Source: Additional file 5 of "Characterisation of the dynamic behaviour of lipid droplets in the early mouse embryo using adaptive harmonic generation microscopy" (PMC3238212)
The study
The authors built a laser-scanning harmonic generation microscope with adaptive optics, which images living mouse embryos without added dyes, and used it to study where lipid droplets are and how they behave during early development.

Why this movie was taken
It is part of the basic description of lipid droplets over time. A CD1 mouse embryo, with no inhibitor mentioned, was cultured under the microscope at 37°C and filmed from the compacted morula stage onwards. Grey is third harmonic generation (THG), which arises at interfaces and optical inhomogeneities; at these stages most of it comes from lipid droplets. Magenta is second harmonic generation (SHG), produced by ordered structures such as spindle microtubules. Single panel; each image is an extended focus projection of a z-stack. The first frame is a text card. Images are 20 min apart according to the caption; the clock on the last frame reads 17h:20m. Scale bar 20 µm.

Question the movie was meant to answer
How do the embryo and the position, number, size and movement of its lipid droplets behave over this period?

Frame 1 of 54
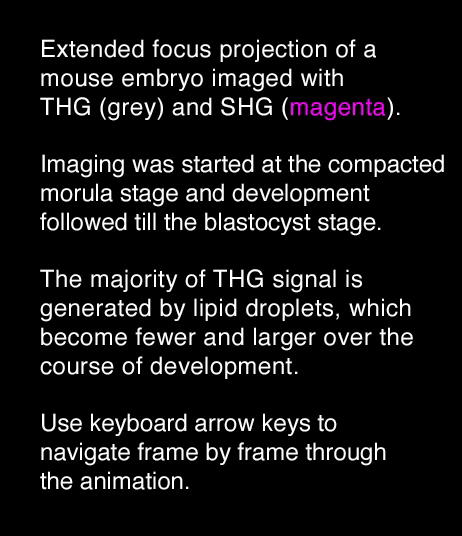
The system is a living mouse embryo on its way from compacted morula to blastocyst. In a compacted morula, E-cadherin adhesion flattens the blastomeres against one another, and the outer cells polarise. From other work, these outer cells become trophectoderm, seal their junctions and pump sodium inward; water follows and opens the blastocoel, while enclosed cells form the inner cell mass. Each blastomere also inherits lipid droplets from the egg: neutral-lipid cores wrapped in a phospholipid monolayer with associated proteins. They store fatty acids for fuel and membrane synthesis, and can be moved, consumed or fused.

The embryo carries no dye, so its own structure supplies the contrast. THG arises where refractive properties change sharply, chiefly at droplets, and SHG can reveal ordered spindle microtubules when cells divide. The experiment asks how droplet position, number, size and movement change as the embryo divides and cavitates. Since each image collapses a z-stack, droplets at different depths may overlap and look like clusters.

No embryo is visible yet. The opening card says only that filming began at compaction and that droplets become fewer and larger, a claim the coming frames must test. Fusion, lipid transfer between droplets or selective consumption of small ones could each produce that trend.

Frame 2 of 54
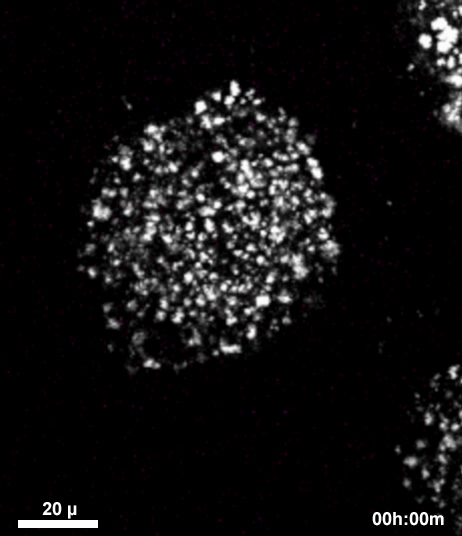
At the start of filming, the compacted morula holds its lipid as many small stores spread through nearly all its blastomeres. Several hundred THG-bright droplets, mostly about 1–2 µm across with a few larger bodies or tight clusters, fill an embryo roughly 65–70 µm wide. Their near-even spread fits each blastomere having inherited a share of the egg's droplets at cleavage. The blastomeres press together so closely that droplets alone do not mark cell borders, and no droplet-free cavity is open, so the embryo has not visibly begun to cavitate.

Small droplet-poor pockets interrupt the field. One at the embryo's edge, ringed by droplets, is probably a cell already in mitosis rather than a nucleus. In an optical section of the same embryo it is about 15–20 µm across, nearly a whole blastomere, and carries a faint SHG patch along one side, as expected if a spindle has cleared droplets from the cell's middle. The patch is barely above background here, so this stays tentative. Parts of two neighbouring embryos also carry droplets, one with noticeably larger ones, hinting that droplet size varies with stage or condition. This is the baseline for judging coarsening.

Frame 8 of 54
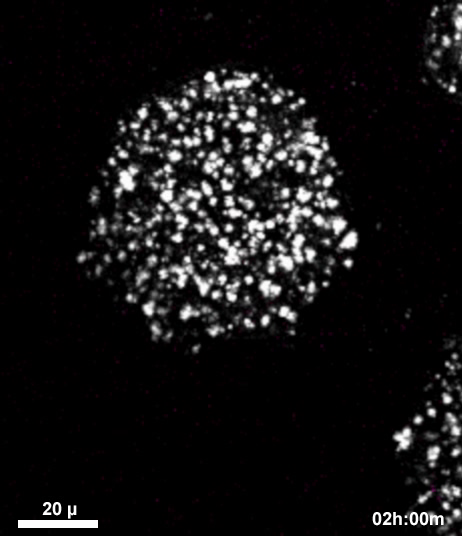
The blastomeres are beginning to consolidate their lipid into fewer, more distinct stores. The fine droplets that filled the spaces between brighter ones have thinned gradually over these two hours, leaving more separate THG bodies, many about 2 µm across, with wider dark gaps. Droplets probably fuse or pass lipid to larger neighbours, since consumption alone would not enlarge the survivors. Tight clustering below the resolution limit could look similar, and stronger THG signal could exaggerate the sizes. The droplet pattern rearranges so much in each 20 minutes that single droplets cannot be followed into a merger.

One cell has probably divided at the embryo's edge. At 0 h 20 min two faint SHG patches face each other about 17 µm apart across the droplet-poor pocket, like the halves of a late spindle. By 0 h 40 min droplets fill the pocket, and at 1 h 20 min a compact SHG spot sits at that edge, perhaps the last bridge microtubules. The embryo keeps its overall size but becomes rounder. Droplets still span it, with no cavity. The neighbour that seemed richer in large droplets now shows smaller ones as a different part comes into view, so it is weak evidence for a stage difference.

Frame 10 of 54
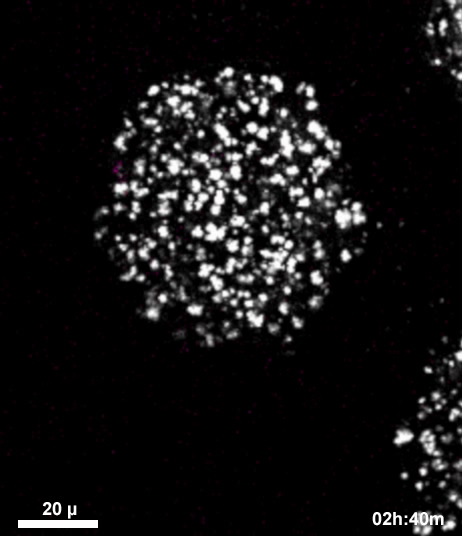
At least two blastomeres have probably entered mitosis. Two SHG patches appear at 2 h 20 min, a compact one a few micrometres across deep in the embryo's outline and a more diffuse one near its edge, in a gap between droplets. Only ordered structures give SHG, so aligned spindle microtubules are the likely source. Twenty minutes later the inner patch has gone, and only a small patch remains at the edge, slightly displaced. Such brevity suits a spindle that assembles and breaks down within one division, although a spindle that tilts can also lose SHG. I cannot see daughter cells separate, so completed division is inferred.

The outline turns more lobed, with a droplet-rich bulge on one side, perhaps because mitotic cells round up and loosen from their neighbours. Droplets stay spread across the embryo, ready to be shared between daughters. They look somewhat more discrete with less fine material between them, extending the coarsening, but still no cavity has opened.

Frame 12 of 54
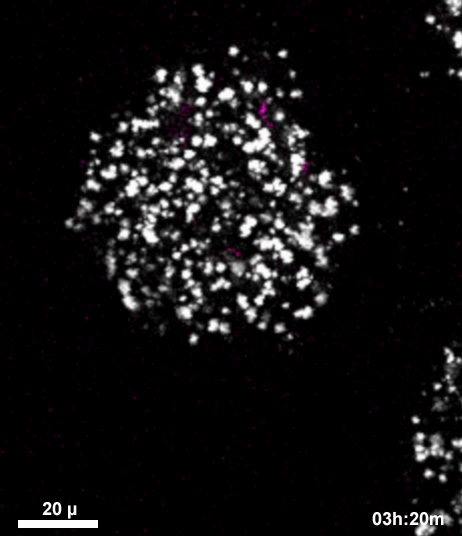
The embryo is going through a partly synchronous wave of division, with more blastomeres probably in mitosis than before. The edge SHG patch persists at 3 h 00 min while new patches appear on another side of the embryo; by 3 h 20 min it has nearly vanished and signal lies at about four other sites. The largest is a diffuse patch 6–9 µm across in a droplet-poor pocket, as expected if a spindle excludes droplets from the cell centre. The patches need not equal the number of dividing cells: antiparallel microtubules cancel SHG at the spindle midzone, so one spindle can appear as two patches.

The outline becomes more lobed and a few micrometres wider, with droplets carried into separate bulges. Mitotic rounding and transient loosening of compaction probably cause this, although embryo rotation could contribute. Droplets still occupy every region, separated by wider gaps; this rearrangement alone could space them out, so it is weak evidence for further fusion. No cavity has opened.

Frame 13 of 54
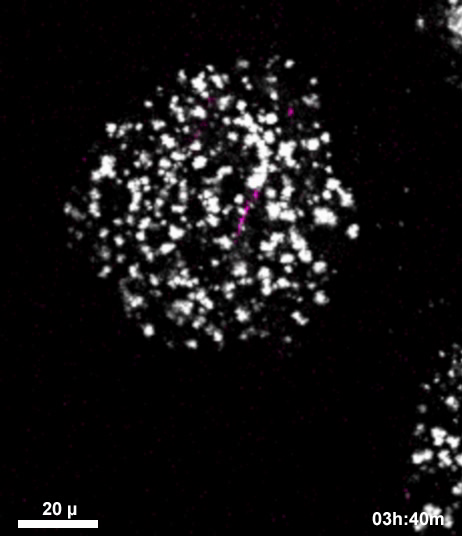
The wave of division continues, with different spindle microtubules now in view. A thin SHG line about 13 µm long appears deep within the embryo's outline, while the patches near the right edge and in the lower half are gone. A bundle this narrow is probably an elongated late spindle, or microtubules left between separating daughters. In other mouse embryo work, sister blastomeres stay joined by microtubule bridges, but SHG needs parallel polarity, so an edge-on spindle half or bundle along a cell border is also possible.

The broad upper-left patch shrinks to two faint streaks, as if that spindle were disassembling or tilting. Only a compact spot remains on the upper right.

Droplets form a curved, crowded band leading to one end of the line, beside a droplet-poor pocket. They may be packed against a cell border by a spindle or nucleus, or simply overlap in projection, so this band is not evidence of fusion. Lipid still spans the embryo and no cavity has opened.

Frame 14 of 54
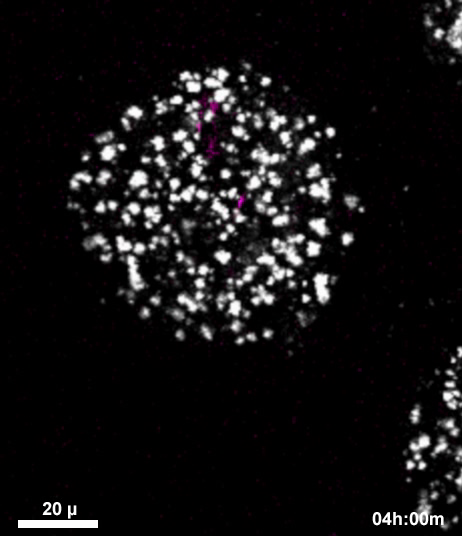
The division wave is still running, with one probable spindle strengthening while the microtubules of another shrink. At the upper pole, SHG returns where only faint streaks were left, as two main patches about 10 µm apart flanking a weak gap, with a smaller patch to one side. Two spindle halves separated by an SHG-silent midzone would look like this, although two neighbouring mitotic cells could too. My suggestion that this spindle was disassembling now looks less likely than tilting, unless a second cell has entered mitosis there.

The deep 13 µm line is reduced to a compact rod about 3–4 µm long near the same place. Microtubules narrowing into a midbody after division could do this, but a tilted bundle would also look shorter.

The crowded droplet band beside that line has dispersed into separate bodies, so it was temporary packing or overlap rather than fusion. The embryo is rounder, probably as some cells flatten together again. Droplets remain throughout, and no cavity is visible.

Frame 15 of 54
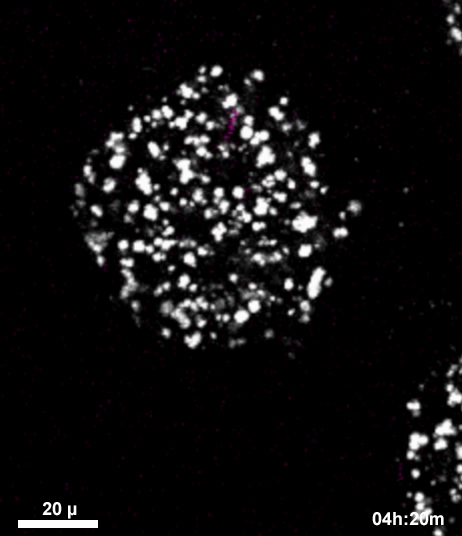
The division wave is probably winding down as spindle microtubules are dismantled and the cells press together again. At the upper pole, the two SHG patches have given way to one thin streak about 7–8 µm long, and the deep rod is reduced to a barely detectable trace. An anaphase spindle collapsing into a narrow bundle between daughters would fit, so the streak may be a late spindle or bridge, although a tilted spindle seen edge-on would also look thin. No daughter cells can be seen separating, but the embryo tightens by about 3 µm in diameter in this step, undoing the slight swelling of the wave, as expected if rounded cells flatten back onto their neighbours.

Droplets now sit as more discrete bodies with wider gaps between them, and droplet-poor pockets lie below the streak and near the embryo's centre. These are probably re-forming nuclei or spindle-cleared cytoplasm rather than early blastocoel, as droplets still span the embryo. Some bodies look larger and rounder, which suits continued coarsening, but one 20 min step cannot separate fusion from regrouping. An elongated body about 7 µm long at the right edge persists, so some droplet groups are stable, probably as a tight cluster.

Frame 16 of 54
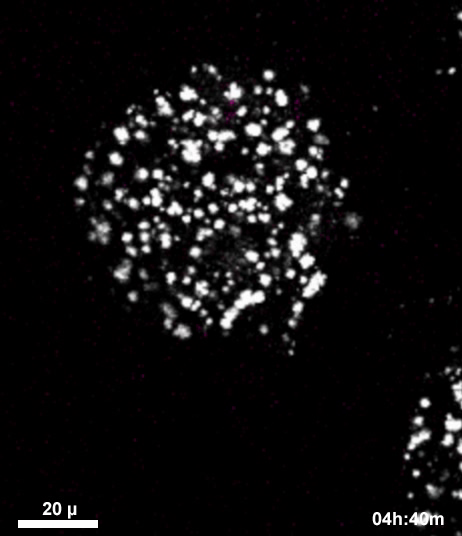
The division wave keeps subsiding while the blastomeres gather droplets into tight groups. The streak at the upper pole has shrunk to faint SHG patches, and the deep rod's trace is gone, as expected if the last spindle or bridge microtubules are coming apart. Another weak SHG patch to its right, near the edge, could be a new spindle but is too faint to call.

Near the lower edge, where droplets were mostly separate, they now form a curved chain about 12 µm long, probably pressed against a cell border or around a re-forming nucleus. The chain and a lobed body about 5 µm across in the upper half look knobbly. Fused lipid should round up quickly under surface tension, so clustering is likelier than completed fusion, and some of the apparent enlargement is probably grouping.

A pocket below the embryo's centre holds only faint, fine THG, perhaps a nucleus with small droplets above or below it. Droplets still surround it, so it is not evidence of a blastocoel.

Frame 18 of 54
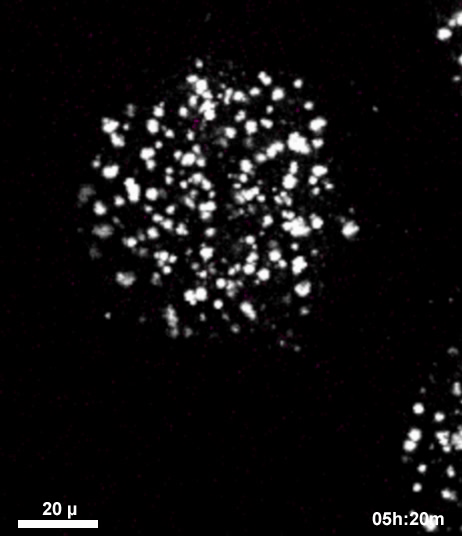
The division wave is fading in the blastomeres at the upper pole, but another cell has probably entered mitosis deeper in the embryo. At the upper pole SHG persists, tightening to a compact spot about 2–3 µm across at 5 h 00 min and then fading as it shifts sideways. This suits a remnant of spindle or bridge microtubules carried along as daughter cells settle, though a tilted spindle remains possible. The weak patch to its right does not grow, so it gives little support for a new spindle.

Below the centre, a pocket about 10 µm wide clears of droplets at 5 h 00 min and is then partly reoccupied. A small SHG spot lies in this region at 5 h 00 min, and by 5 h 20 min faint SHG lies within a droplet-poor zone nearby, in an optical section as well, so a spindle probably cleared it.

The curved chain near the lower edge disperses within 20 min, and the lobed upper body loosens while other clusters about 5 µm across appear elsewhere. This supports reversible packing, probably by moving cytoplasm and cell borders, over completed fusion. The right-edge group I called stable also loses its elongated form, so it was only longer-lived.

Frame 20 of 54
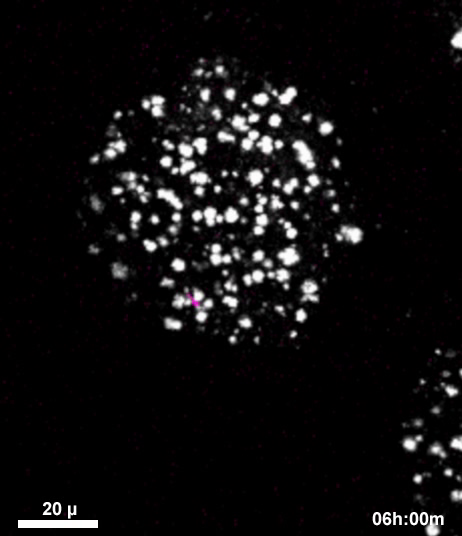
At least one blastomere is probably finishing a late division, so the wave has stragglers. Where only faint SHG lay about 9 µm away at 5 h 20 min, a compact bright SHG spot appears near the lower edge at 5 h 40 min and persists at 6 h 00 min as a slanted rod about 4 µm long. Droplets crowd closely around it, unlike the cleared pocket before, so late-spindle or bridge microtubules are likelier than a full metaphase spindle. It may belong to the same division, though I cannot follow the cell between images. The upper-pole trace is gone, and a short streak near the upper right brightens only briefly.

Droplets now form rows and arcs around several dark pockets, probably because nuclei re-formed after mitosis push lipid toward cell borders. Fine droplets look scarcer and many bodies more discrete, adding modest support for coarsening. A smooth body roughly 5 µm across at 5 h 40 min gives way to a lobed group nearby, if it is the same lipid, so lasting fusion remains unproven. No single pocket dominates as a blastocoel would.

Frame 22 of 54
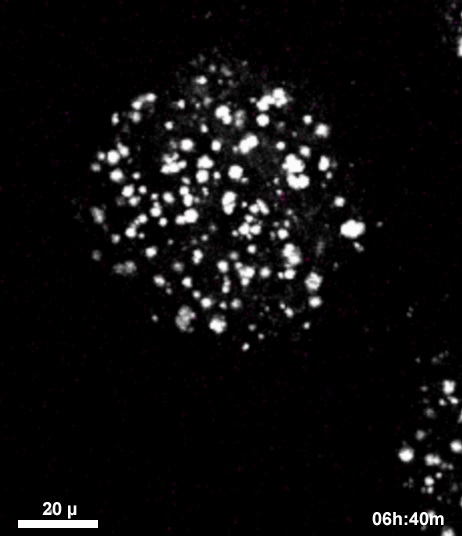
The embryo is probably largely back in interphase. The bright SHG rod near the lower edge has gone by 6 h 20 min, but an optical section of the embryo at 6 h 40 min still holds an SHG spot about 3–4 µm across near the same edge, so some bridge microtubules may outlast the division; a tilting bundle would explain the flicker too. Inside the right flank only a barely detectable SHG trace remains.

The blastomeres continue to concentrate their lipid. Fewer droplets are visible and the gaps are wider. On the right edge, a knobbly group has become a smoother oval about 6 µm long, a good candidate for fusion, although signal saturation could hide borders within a tight cluster. Elsewhere grouping still looks reversible: the long upper-right body has given way to two lobed ones, and a rosette in the lower right forms and then loosens.

The right flank grows poorer in bright droplets over two steps, leaving a zone roughly 10 µm wide. Faint THG haze within and beside it suggests cytoplasm or a nucleus, and the optical section shows no clear fluid space anywhere yet.

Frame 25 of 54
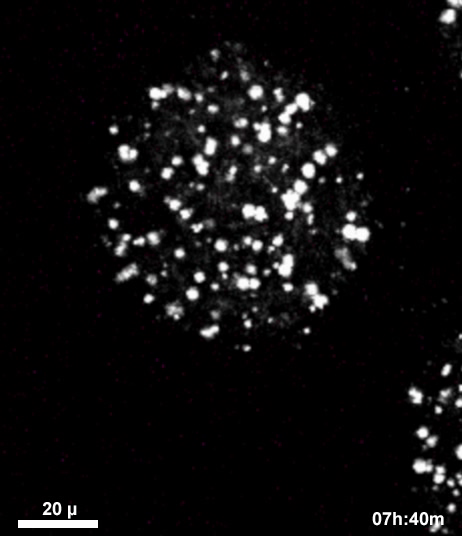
The embryo has begun to cavitate while its blastomeres keep concentrating their lipid. Stacked droplets hide the first fluid in this projection, but an optical section of the same embryo shows a dark space about 9 µm wide by 7 h 20 min, opening inside a patch of fine THG haze. By 7 h 40 min two spaces of roughly 15 µm each lie side by side, split by a thin wall. They are free of THG, unlike the grainy cytoplasm and nuclei around them, so fluid is the likely content. In other mouse embryos the blastocoel also starts as several small lumens between cells (PMC6912163). The embryo is still about 70 µm wide, so this first fluid has hardly stretched it.

Droplets thin out most clearly in the left and central regions by 7 h 40 min, leaving wide gaps between single bodies, pairs and short chains. Fluid opening there may push some aside. Since the remaining singles are only modestly larger, fusion or lipid transfer may be working alongside consumption, and projection overlap still hides part of the count.

The right-edge oval I proposed as a fusion resolves into two touching round droplets, so it was a tight cluster. Close contact evidently need not lead to merger, perhaps because the proteins on droplet surfaces hold their monolayers apart. The SHG trace in the right flank is gone by 7 h 20 min and no new spindle is evident.

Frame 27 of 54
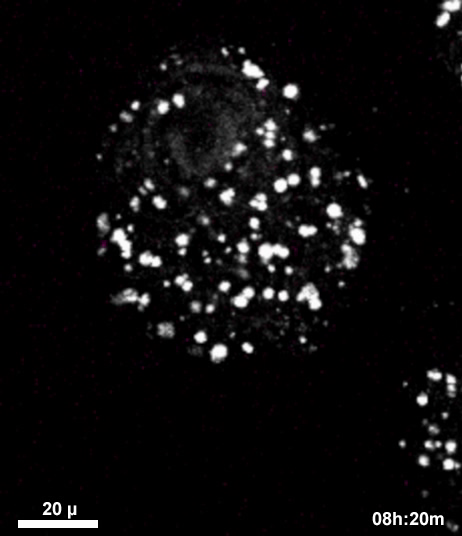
The embryo merges its young fluid spaces into a single blastocoel on its upper left side. At 8 h 00 min a faint rounded THG contour appears there among thinning droplets, and an optical section of the same embryo shows two cavities, about 22 and 16 µm wide, parted by a thin cell border. By 8 h 20 min that section holds one cavity about 31 µm wide, so the two have probably coalesced, although the smaller could have shrunk or left the plane. In this projection nested arcs enclose the same nearly droplet-free zone; the section has only one boundary, so the arcs are probably that fluid–cell boundary seen at different depths. Outer cells probably pump ions inward through sealed junctions, and the water that follows pushes neighbouring cells aside, carrying their droplets to the thin outer rim and the opposite side. Much of the local droplet loss is therefore displacement rather than consumption.

The embryo starts to lengthen, from about 73 to 78 µm in section, so the fluid now begins to stretch it as well as rearrange cells. The touching right-edge droplets move slightly apart at 8 h 00 min, confirming that they had not fused. A tiny SHG patch on the left edge in both new images may be one late spindle.

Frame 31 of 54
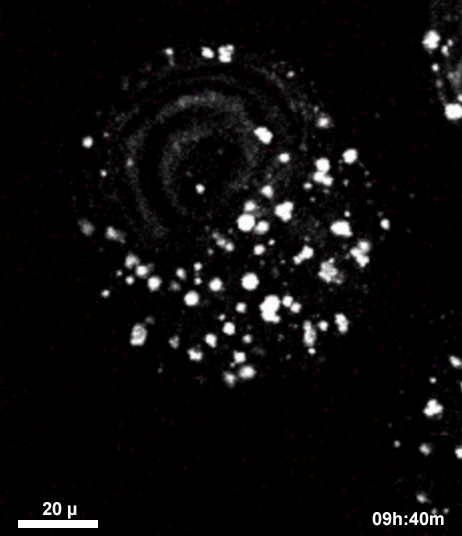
The embryo is now inflating its single blastocoel. The droplet-poor zone widens steadily from about 28 to roughly 45 µm over 80 minutes, and the embryo itself grows along the cavity's axis, so fluid intake now stretches it as well as displacing cells. More nested THG arcs appear as the cavity deepens; each is probably the domed fluid–cell boundary cut by a different optical plane. Only a few droplets remain in the thin cell layer over the cavity, probably future mural trophectoderm. Most lie opposite, where the inner cell mass probably forms, although outer cells there overlap it in projection. The lone droplet within the arcs probably lies above or below the fluid.

A few droplets may be merging. Two smooth, round bodies about 4–5 µm wide appear by 9 h 00 min, after a tight cluster nearby, and apparently persist to 9 h 40 min, as fused lipid should. Their signal is bright enough to hide inner borders, and they cannot be followed between images. Other clusters stay knobbly or grainy, and typical droplet size across the embryo hardly changes, so fusion, if it occurs, looks selective. The left-edge SHG patch has gone and no clear spindle replaces it.

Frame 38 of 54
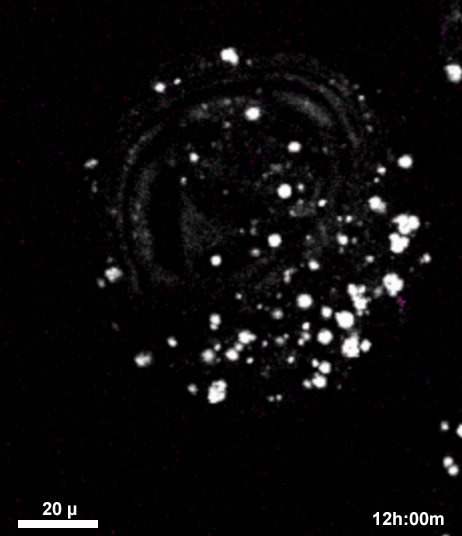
The embryo keeps expanding its blastocoel into a clear blastocyst: the arc-bounded zone grows from about 45 to 60 µm and the embryo from about 78 to 86 µm, with no collapse in the images. Steady expansion requires outer cells to stay sealed while they probably keep pumping ions inward. The broad THG haze now inside the arcs is probably the domed fluid–cell boundary grazed face-on.

Stretching spreads the lipid as well. Well-separated round droplets, mostly 2–4 µm, now lie across the cavity's outline, probably in thin cells above or below the fluid, while most lipid crowds into a crescent at the opposite pole.

Fewer droplets are visible, but grouping remains reversible: two compact bodies on the right flank at 11 h 20 min separate into several droplets, then regroup. A large lobed body also resolves into round units, so size alone still does not prove fusion.

On the lower right flank, diffuse SHG about 6 µm long appears at 11 h 20 min and shrinks to a 2–3 µm spot, suggesting one late division during expansion.

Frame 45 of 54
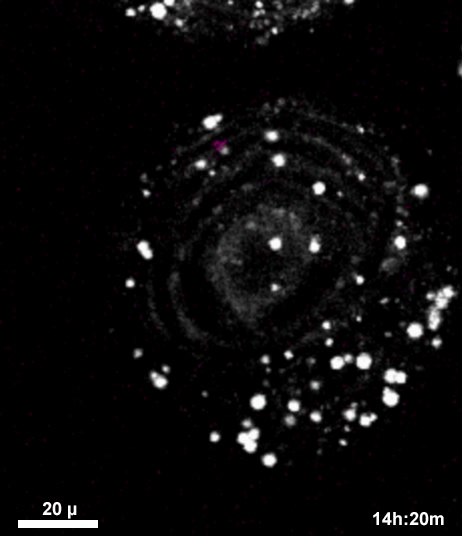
The blastocyst lets some fluid out of its blastocoel and then refills it. It is still fully expanded at 12 h 40 min, but by 13 h 00 min it has narrowed by roughly 6–8 µm, and in an optical section of the same embryo the cavity loses about 30% of its area in that single step. It then refills steadily and regains its earlier area by 14 h 20 min. The loss takes at most 20 minutes and recovery about 80, which suits a brief leak followed by pumping. A change of viewing plane alone is unlikely, as the whole outline shrinks too. Mouse blastocysts are known to collapse and re-expand (PMC12043133).

Just before the loss, a cell in the cavity's wall probably divides. At 12 h 20 min two SHG patches about 12 µm apart lie in the layer over the cavity, and in the section a rounded, droplet-bearing cell bulges into the fluid at 12 h 20–12 h 40 min. In other mouse embryo work, mitotic rounding in trophectoderm can let fluid escape; the order of events fits, but one episode cannot prove the link. Other brief SHG patches, on the right and lower right flanks and later over the cavity, suggest that a few cells keep dividing.

Visible droplets become fewer, and small ones thin out most. A crowded body at 12 h 20 min separates again by 12 h 40 min, so grouping remains reversible; no merger is seen.

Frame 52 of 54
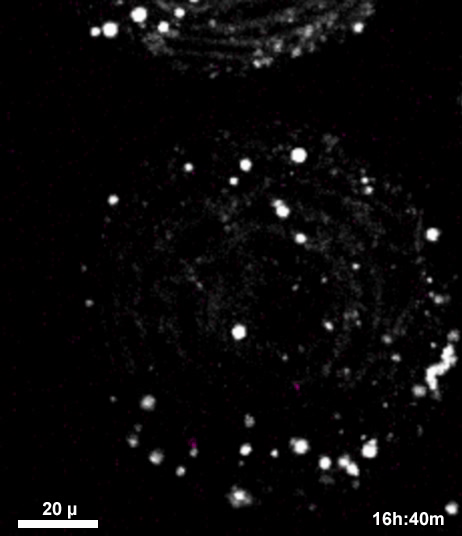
The blastocyst expands past its earlier peak to roughly 92 µm wide, so its wall holds fluid and probably keeps pumping ions. In an optical section the cavity keeps a sharp outline and grows to about 62 µm by 16 h 40 min, although the nested THG arcs and central haze fade from 15 h 00 min. A neighbouring embryo shows clear arcs throughout, so general signal loss is unlikely; the domed boundary has probably partly left the imaged depth.

A SHG streak in the left wall shrinks within 20 min, probably a late spindle, though drifting debris nearby weakens this. The 15 h 20 min image repeats the 15 h 00 min one, so nothing can be read over that step. Small patches later recur beside the droplet-rich pole, suggesting divisions continue.

That pole's lipid crescent thins in two sudden steps, by 15 h 00 min and after 16 h 00 min. In section the cell mass opposite the cavity also shrinks toward a thin rim, so the embryo has probably turned or shifted in depth, carrying lipid out of view; spreading and consumption may add to this. Several 15 h 40 min bodies show paler centres, suggesting signal from droplet surfaces or small rosettes. The knobbly right-edge chain has not rounded up, so it remains clustered rather than fused.

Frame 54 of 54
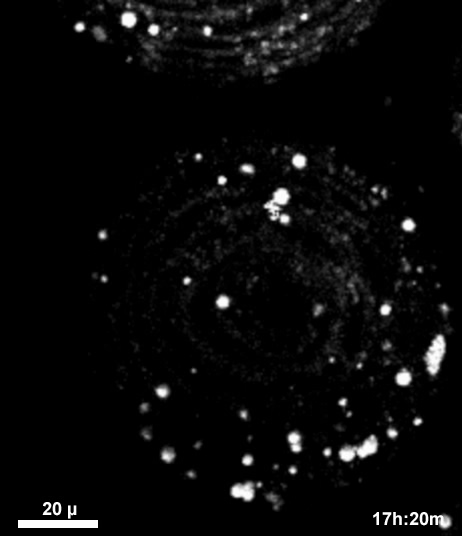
The blastocyst keeps most of its expansion, staying about 90 µm wide, so its wall still retains fluid. Its cavity looks slightly smaller in an optical section, about 57 µm against 62 µm at 16 h 40 min, from a small loss of fluid or a shift of plane. Faint nested THG arcs return without growth, so arc strength is a poor gauge of cavity volume.

Its lipid keeps regrouping. The right-edge chain loosens by 17 h 00 min, then packs into a grainy body about 10 µm long; the grain suggests many unfused droplets. A smooth round body about 4 µm wide now lies near it, perhaps released from the group or newly fused. SHG appears in the cavity's upper outline at 17 h 00 min beside jagged THG, which suggests a moving particle more than a spindle. The last image carries no SHG signal at all, so whether that structure has gone cannot be judged.

Overall, about 270 bright THG bodies have become roughly 65, which supports the 'fewer' in the opening claim. The 'larger' is weaker: typical apparent width rose mainly in the first four to five hours and has since stayed near 2 µm, with the largest bodies about 4 µm. Consolidation could explain early loss, but later loss without growth points to consumption or lipid leaving the imaged depth. No merger was followed directly.

